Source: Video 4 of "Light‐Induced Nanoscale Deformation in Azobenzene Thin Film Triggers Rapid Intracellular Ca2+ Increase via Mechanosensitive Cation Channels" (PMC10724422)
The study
The authors grow a layer of MDCK II dog kidney epithelial cells on a fibronectin-coated, 250 nm thick azobenzene glass film (DR1-glass). Scanning a 488 nm laser over chosen regions makes the film move under the cells. They film calcium in the cells before and after this, with and without drugs.

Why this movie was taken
It is one of the drug tests. The cells were given thapsigargin (1 µM, about 15 min beforehand), which blocks the SERCA pump and empties calcium stores inside the cell. All cells express the red calcium sensor jRCaMP1b, shown in grey (brighter when cytosolic calcium rises). Single panel, confocal, about 1.23 s per frame, clock 0 to 159.9 s. By the methods, 10 baseline frames come first, then one laser scan of 15 narrow rectangles (each 1.4 × 80 µm), then 121 frames; the rectangles are not drawn. Scale bar 20 µm. The frames carry no drug label; the treatment is taken from the video number.

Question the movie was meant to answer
With the internal stores emptied, what does cytosolic calcium do, if anything, when the film is deformed?

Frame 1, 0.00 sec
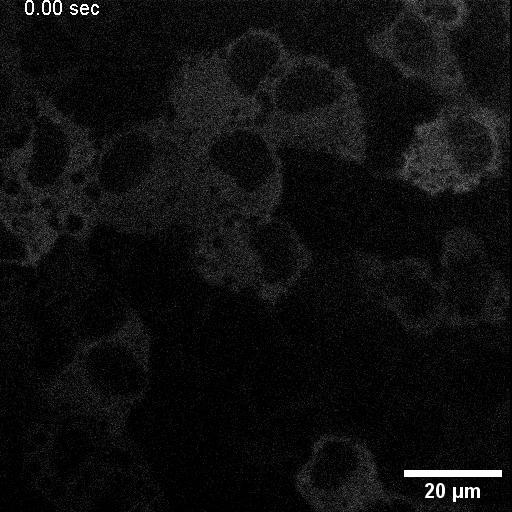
These MDCK cells keep cytosolic calcium very low, normally near 100 nM, by pumping it out across the plasma membrane and, through SERCA, into the endoplasmic reticulum. A mechanical stimulus can raise it by two routes: entry through plasma-membrane channels, or release from the ER, often through IP3 receptors. With SERCA blocked by thapsigargin, the ER leaks empty and cannot refill, so a rise when the film moves beneath the cells would point to entry from outside. One complication is known from other cells: empty stores activate STIM proteins, which open Orai channels, so store-operated entry may already be running and could raise the baseline.

At this pre-scan moment the cells look quiet. jRCaMP1b is dim in the cytoplasm and largely absent from the nuclei, which appear as dark ovals; small dark vacuole-like compartments in the cells at the left also exclude it. One cell toward the upper right is brighter, but a single-wavelength sensor cannot separate higher calcium from more sensor, and one frame cannot show whether it is changing. The dark areas between visible cells are probably monolayer cells with little sensor rather than gaps. Any calcium left by the thapsigargin treatment itself cannot be judged without an untreated comparison.

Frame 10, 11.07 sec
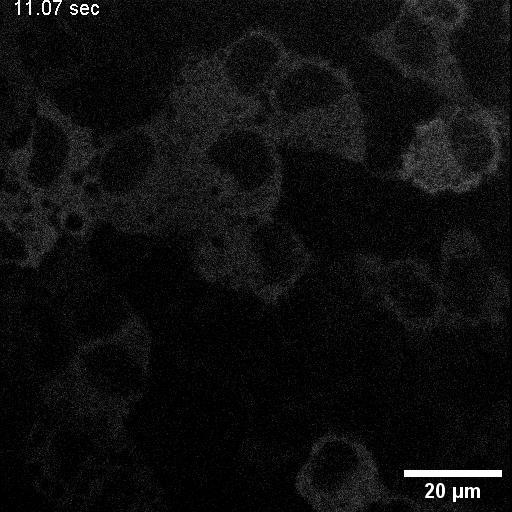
The cells hold cytosolic calcium steady through what should be the whole baseline: at 1.23 s per frame, this is the tenth frame, so by the methods the laser scan comes next. jRCaMP1b shows no lasting rise, wave or isolated flash in any cell, and the small differences are no larger than frame-to-frame noise.

Entry, leak and extrusion therefore seem to be balanced. In other cells, the calcium that thapsigargin releases from the ER is mostly cleared within minutes, so that transient is probably over after 15 min. Any store-operated entry would have to be matched by plasma-membrane pumps and exchangers. A flat trace cannot show how large that entry is, or prove that the stores are empty.

The brighter cell at the upper right also stays constant, which argues against a passing spike and fits higher sensor expression, though sustained high calcium remains possible. A rise after the scan would thus stand out from a stable baseline.

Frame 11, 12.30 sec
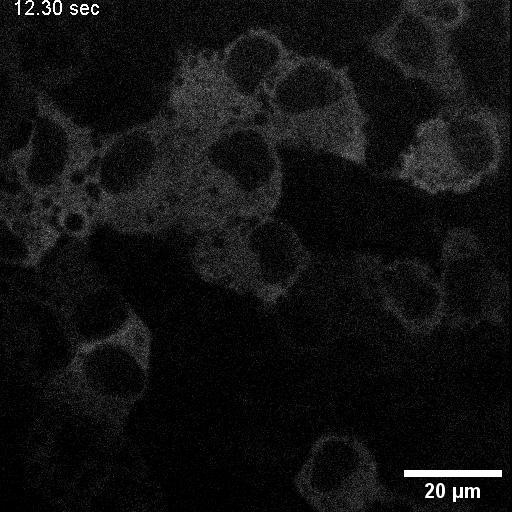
Cytosolic calcium jumps in much of the visible layer in the first frame after the scan, the timing expected if the moving film opened a calcium route. In one frame step jRCaMP1b rises by about 30 to 70% in the left and central cells and about 45 to 60% in the two upper cells, far beyond the baseline noise. The lower-left cell responds most: its cytoplasm above the nucleus reaches about 2.4 times baseline, while the part below is only about 1.3 times, so calcium has probably entered or been released on one side and not yet spread. The bright upper-right cell gains only about 13%, and the bottom cell and the one at the right edge do not respond.

Nuclei and vacuole-like compartments keep their pre-scan pattern; they look crisper because brighter cytoplasm sets them off, so a focus jump is not needed. Blue light acting on the sensor is unlikely, since jRCaMP1b showed no photoswitching [PMC4846379].

With stores presumably emptied, entry from outside, mechanically gated or store-operated, is the leading explanation. Laser heating or a store that thapsigargin spares could also contribute.

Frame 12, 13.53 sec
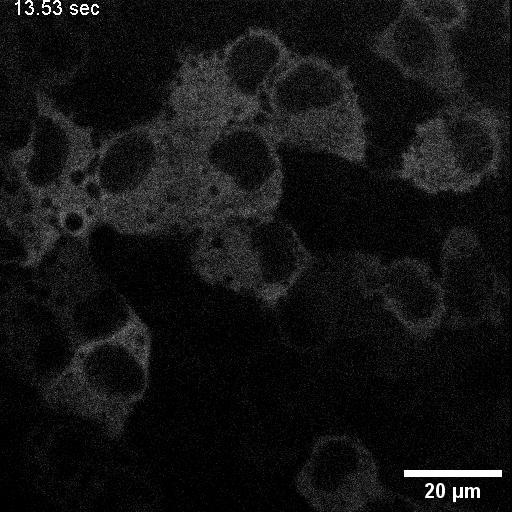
Calcium keeps climbing across the responding cells, so this is a developing response and not a single step. jRCaMP1b reaches about 2.1 times baseline in the central cell next to the vacuole-rich one and 1.8 times in its partner to the right. In the lower-left cell the rise now fills the cytoplasm below the nucleus, which goes from 1.3 to 2.3 times baseline in one frame: calcium has spread through the cell within about a second. Its faint neighbours also brighten.

The cell right of centre joins about one frame late, at about 1.4 times baseline after almost no change before, while the left cell rises only slowly. Different delays could reflect how the film moved under each cell, how many channels each carries, or signal passed between neighbours. The bright upper-right cell already slips back and the bottom cell dims slightly, so the response is confined to part of the field.

The compartments and nuclear outlines still match those before the scan, so continuing focus movement does not explain the rise. Faint cells below and right of the central cluster emerge too, showing that the dark areas hold low-sensor cells.

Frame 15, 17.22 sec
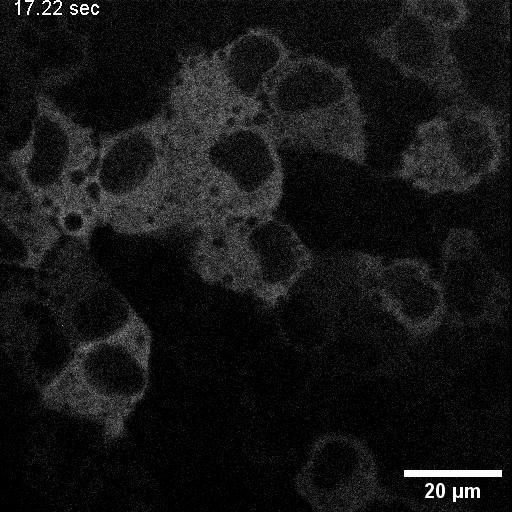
The cells are in a strong, prolonged calcium rise about five seconds after the presumed scan. jRCaMP1b reaches about 2.7 and 2.3 times baseline in the two central cells, 3.5 times in the lower-left cell below its nucleus, and 1.9 times in the cell right of centre. The vacuole-rich left cell lags at about 1.5 times. All began within a frame or two of the scan, so neighbours differ mainly in how fast they climb, and no front is seen passing from cell to cell.

The two upper cells behave differently: one has reached its peak, near 1.9 times baseline, and its right-hand neighbour has already begun to fall. The bright upper-right cell is back at its starting level and the bottom cell lies about 17% below.

A climb lasting seconds is slower than the sensor, whose signal fell by half in about 0.5 s after stimulation in mouse cortex [PMC4846379], so calcium itself is still accumulating. With SERCA blocked, that probably means sustained entry outrunning plasma-membrane extrusion. Opposite trends between neighbours fit cells with different entry or clearance.

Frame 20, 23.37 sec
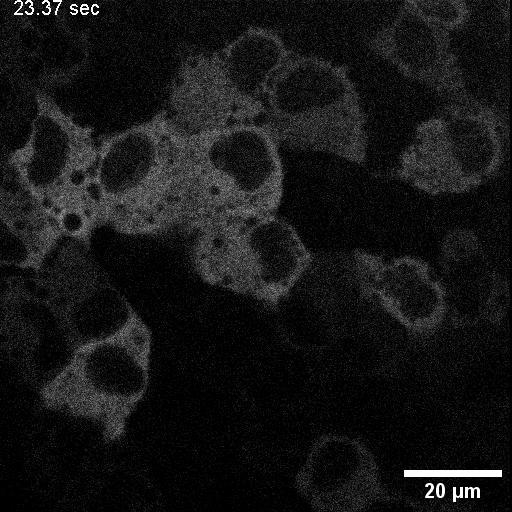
Most responding cells approach their calcium peak about 11 s after the presumed scan, while the upper pair is already recovering. jRCaMP1b levels off at about 3.1 times baseline in the central cell beside the vacuole-rich one and 4 times in the lower-left cell, and still climbs to about 2.6 times in its central partner. The cell right of centre reaches 2.4 times, and the vacuole-rich left cell keeps rising at about 1.8 times.

The upper cell falls from 1.9 to 1.6 times baseline, so a boundary now separates it from its bright central neighbour. Because SERCA should be blocked, plasma-membrane pumps and exchangers, perhaps with mitochondrial uptake, are probably clearing it; its entry must also have closed early. The level reached in the central and lower-left cells suggests entry and removal have come into balance there.

Such a sharp contrast between touching cells argues against calcium equalising freely across their junctions on this time scale. Cell outlines and compartments stay close to their pre-scan pattern, so a change of section is a poor explanation.

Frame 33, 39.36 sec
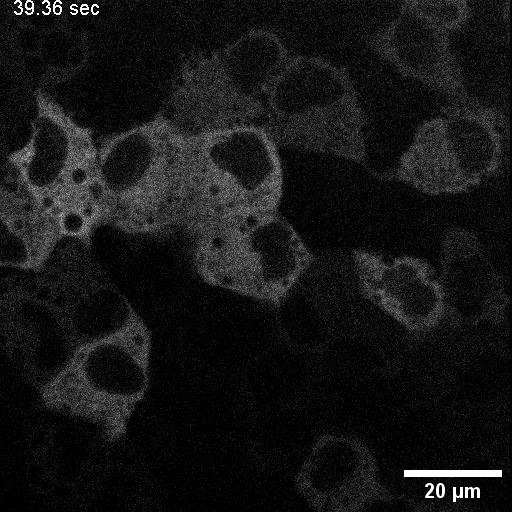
The layer has split into cells that have nearly recovered and cells that stay high, about 27 s after the presumed scan. jRCaMP1b in the two upper cells is down to within about 10 to 20% of baseline, with half of each rise already gone by about 26 s on the clock. The central cell beside the vacuole-rich one has started down, from 3.1 to 2.8 times baseline, while its central partner and the cell below it hold near 2.7 and 2.6 times.

Other cells are still loading: the cell right of centre reaches about 3 times baseline and the vacuole-rich left cell 2.1 times. The lower-left cell stays near 3.8 times. Peaks are therefore staggered over tens of seconds, although the rises began almost together.

Such persistence, with stores presumably emptied and SERCA blocked, is best explained by continued entry across the plasma membrane in the high cells and faster closure or clearance in the upper pair. Small compartments shift or sharpen gradually, which organelle movement or small height changes could produce, but that is too slow and slight to account for a threefold signal.

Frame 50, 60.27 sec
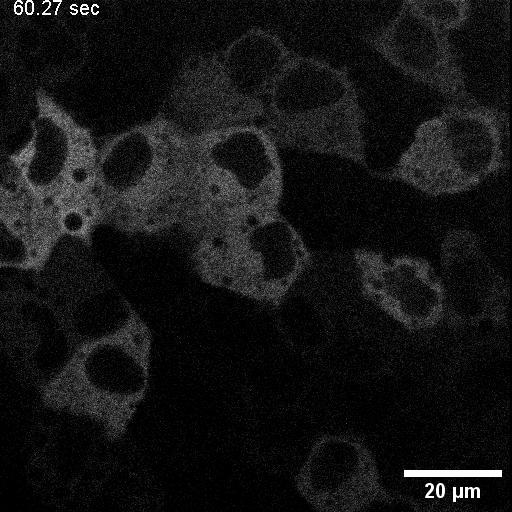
Recovery becomes the main trend about 48 s after the presumed scan, but the vacuole-rich left cell is only now reaching its peak. Its jRCaMP1b signal has climbed from about 2.1 to 2.4 times baseline and levels off at the end of this interval, so it overtakes its slowly fading neighbour. The central cells decline to about 2.4 to 2.5 times baseline and the lower-left cell from 3.8 to 3.3 times, while the cell right of centre stays near its maximum of 3 times. The two upper cells are back at about their starting level.

A fall this slow is far slower than the sensor, so calcium is leaving the cytosol only a little faster than it arrives. With SERCA blocked, plasma-membrane pumps and exchangers must do most of the lasting removal, although mitochondria can take some up. Bleaching adds a little, as cells that never responded also dim by several percent. Nuclei and larger compartments keep their outlines.

The left cell's late peak could come from prolonged entry, weak extrusion, or calcium and messengers received from its neighbours; this movie cannot separate these.

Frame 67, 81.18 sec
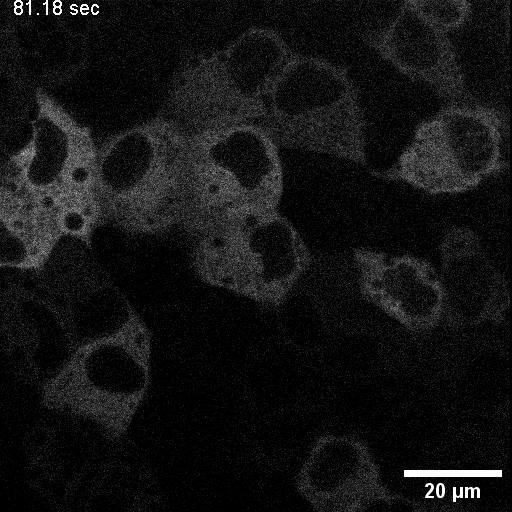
The bright upper-right cell produces a calcium transient of its own during the layer's slow recovery. At about 71 to 74 s, roughly a minute after the presumed scan, its jRCaMP1b signal jumps within about three frames to some 35% above baseline, most strongly, near 45 to 50%, on the side beside its thin process. About half of the rise is gone by roughly 86 s on the clock, so it is still fading here. No neighbour brightens with it, so this is an isolated, local event. A cell with emptied stores would most simply do this by a brief opening of plasma-membrane channels, but it could be spontaneous and need not follow from the deformation.

The other responders continue down slowly: the central cells lie near 2.1 to 2.2 times baseline, the lower-left cell near 2.9 and the cell right of centre near 2.6, while the vacuole-rich left cell holds at about 2.4 times. A dimmer band now separates the two central cells, whose cytoplasm previously looked continuous, perhaps because they thin where they meet. Nuclei and larger compartments keep their outlines, so falling calcium, with some bleaching, explains the general decline.

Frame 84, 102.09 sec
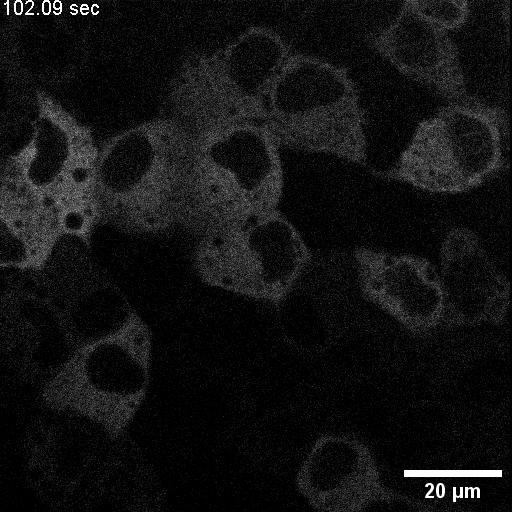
The vacuole-rich left cell now joins the recovery, about 90 s after the presumed scan: after holding for some 25 s, its jRCaMP1b signal falls from about 2.4 to 2.1 times baseline. The central cells reach about 1.9 times, the lower-left cell 2.6 and the cell right of centre 2.4, all still well above their starting levels. The upper-right cell loses most of its isolated transient and stays about 15% above baseline.

One upper cell runs the other way. The right-hand member of the pair, which had recovered, brightens again by about 20%, and the cell beside it stays nearly level. This could be a small second calcium entry or a slight change in cell height; it is too small and slow to tell.

A cell that never responded, above the bright upper-right one, has lost about a fifth of its signal since the scan. If that is bleaching, it explains part of the general fade but not the larger fall of the strongest responders from their peaks. Plasma-membrane extrusion slowly outpacing entry therefore remains the main explanation, with no delayed store release in view.

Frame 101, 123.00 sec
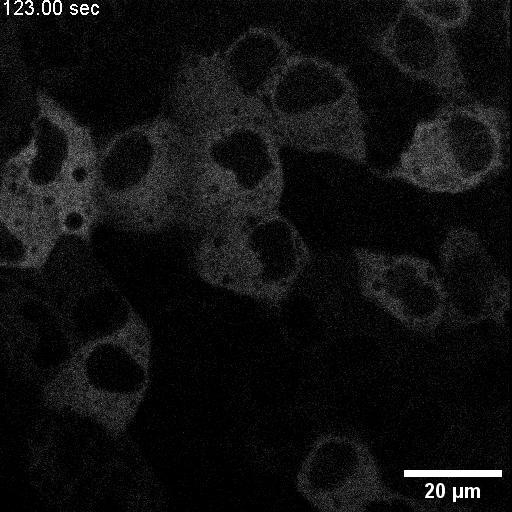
The cells continue their shared, slow recovery to about 111 s after the presumed scan, with no new transient. jRCaMP1b falls to about 1.9 times baseline in the vacuole-rich left cell, 1.7 times in the central cells and 2.0 times right of centre, while the lower-left cell, the strongest responder, still holds about 2.5 times. The upper-right cell stays about 20% above baseline, and the upper pair slips back toward its starting level.

Cells that never responded dim over these 20 s too, by several percent, so bleaching contributes to a fade shared this evenly. It cannot be the whole story across the recovery, because the strongest responders have lost much more since their peaks than the non-responders have since the scan.

The responders remain clearly above their starting signal, and bleaching would make that excess look smaller than it is. Calcium therefore probably has not fully returned to rest: some entry may persist, or extrusion without SERCA may be slow. Nuclei and the largest compartments of the left cell keep their outlines, so the excess there is hard to blame on focus.

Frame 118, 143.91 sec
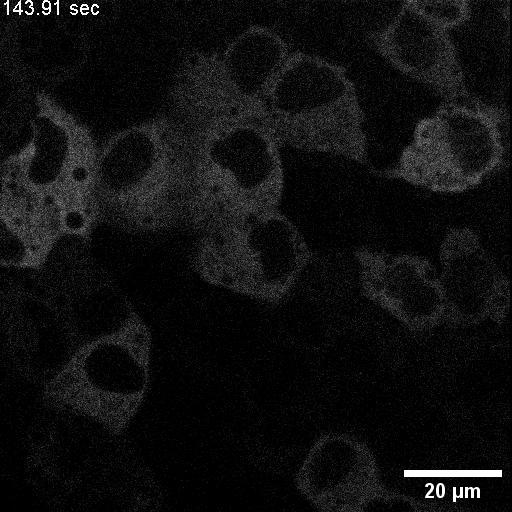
The decline slows in the central cells about 132 s after the presumed scan, but the responders are not back at rest. jRCaMP1b is near 1.6 times baseline in the central pair, 1.8 times in the vacuole-rich left cell and right of centre, and 2.2 to 2.3 times in the lower-left cell below its nucleus. The cell below the central pair has come down further, to about 1.4 times. No cell starts a new transient and no order between neighbours appears.

The upper pair has returned to or slightly below its starting level, as have the cells that never responded. A drop below the start is what bleaching would give, and it means the signals still above baseline underestimate how much calcium remains. Entry and plasma-membrane extrusion in those cells may be approaching a new balance at a raised level.

Small compartments continue to shift slowly, as organelles or cell height change, but the left cell's nucleus and two largest dark compartments keep their outlines.

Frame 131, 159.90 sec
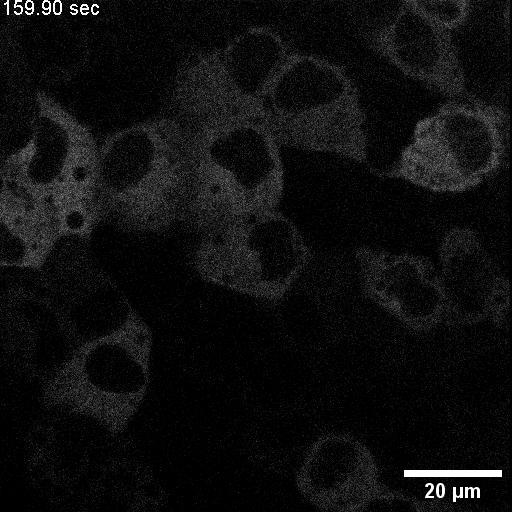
The recording ends with recovery incomplete, about 148 s after the presumed scan. jRCaMP1b remains near 1.6 times baseline in the central cells, 1.7 times in the vacuole-rich left cell and 2.2 times in the lower-left cell below its nucleus, whereas the cell right of centre and the one below the central pair have fallen to about 1.4 and 1.2 times. The upper pair is at or slightly below its start. Cells that never responded have lost about a quarter of their initial signal, probably to bleaching, so the remaining calcium excess is larger than these values suggest.

Overall, most of the brighter cells answered the presumed deformation with a prompt, large rise, two- to fourfold in the strongest, that peaked within seconds in some and up to about 45 s later in others, then declined over minutes. With thapsigargin presumably having emptied the ER, a refilled store is evidently not required for this response, and calcium entry across the plasma membrane is the likely source. The frames do not identify the channel, prove that the stores were empty, or show the film moving. Slow clearance fits cells that have lost SERCA's help, though continuing entry would look the same.

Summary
With SERCA blocked and the ER presumably emptied, the MDCK layer still made a large calcium response. jRCaMP1b was dim and flat from 0 to 11.07 s, then jumped in much of the visible layer at 12.30 s, just after the presumed scan. Peaks were about 4 times baseline in the lower-left cell, about 3 in the central cells and the cell right of centre, 2.4 to 2.6 in the vacuole-rich left cell, and 1.5 to 1.9 in the two upper cells. Timing differed: the upper pair peaked at about 15 to 17 s and recovered by 60 s, the central cells peaked at about 25 to 28 s, and the left cell only near 57 to 59 s. The bottom and right-edge cells did not respond. The bright upper-right cell rose only about 13% at the scan, then fired its own transient at about 71 to 74 s. The others declined over minutes and several were still 1.5 to 2 times baseline at 159.90 s. The pattern of nuclei and vacuoles did not jump at the scan, so focus does not explain the rise. Non-responding cells lost about a quarter of their signal, so bleaching accounts for part of the decline.

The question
The movie answers it clearly in one respect: emptying the stores with thapsigargin did not abolish the rise after the scan. Since the ER should have had little to release and could not refill, the calcium most likely entered across the plasma membrane. In the study's untreated companion movie (Supplemental Video 3), the response was faster, nearly complete by the second frame after the scan; it covered more of the sensor-bearing area (about 78% against 55% above 1.5 times baseline) and was somewhat larger (median peak about 3.2 against 2.7 times). Stores may therefore add speed or size, but one movie of each kind, with different cells and sensor levels, cannot settle that. The movie does not identify the channel. Mechanically gated channels are candidates, and store-operated channels too, since thapsigargin-treated MDCK cells take up calcium when it is returned outside [PMC2925899]. It also does not prove that the stores were empty, nor exclude laser heating or stores that thapsigargin spares. A calcium-free bath would be the direct test.

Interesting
1. Touching neighbours differ sharply: the upper pair recovers within about 45 s while the central cells stay more than twofold raised. They may have received different deformation, or differ in channels or extrusion. I favour different entry, with moderate confidence. Mapping the scanned rectangles onto the cells and blocking plasma-membrane extrusion would separate these.

2. Recovery is slow here, with half of the peak rise lost after about 50 s in a typical responding area, yet it was no faster in the untreated movie (about 65 s). In the Piezo1-knockout movie (Supplemental Video 8) the rise fell by half in about 9 s. The long phase may therefore depend on Piezo1 more than on SERCA, but these are single movies and confidence is low. Piezo1-knockout cells given thapsigargin would test it.

3. The upper-right cell's isolated transient, strongest beside its thin process, came about a minute after the scan with no neighbour following. It could be a spontaneous channel opening or a delayed effect of stress in the layer. I am unsure. Counting such events in unscanned thapsigargin-treated cells, with and without external calcium, would tell.

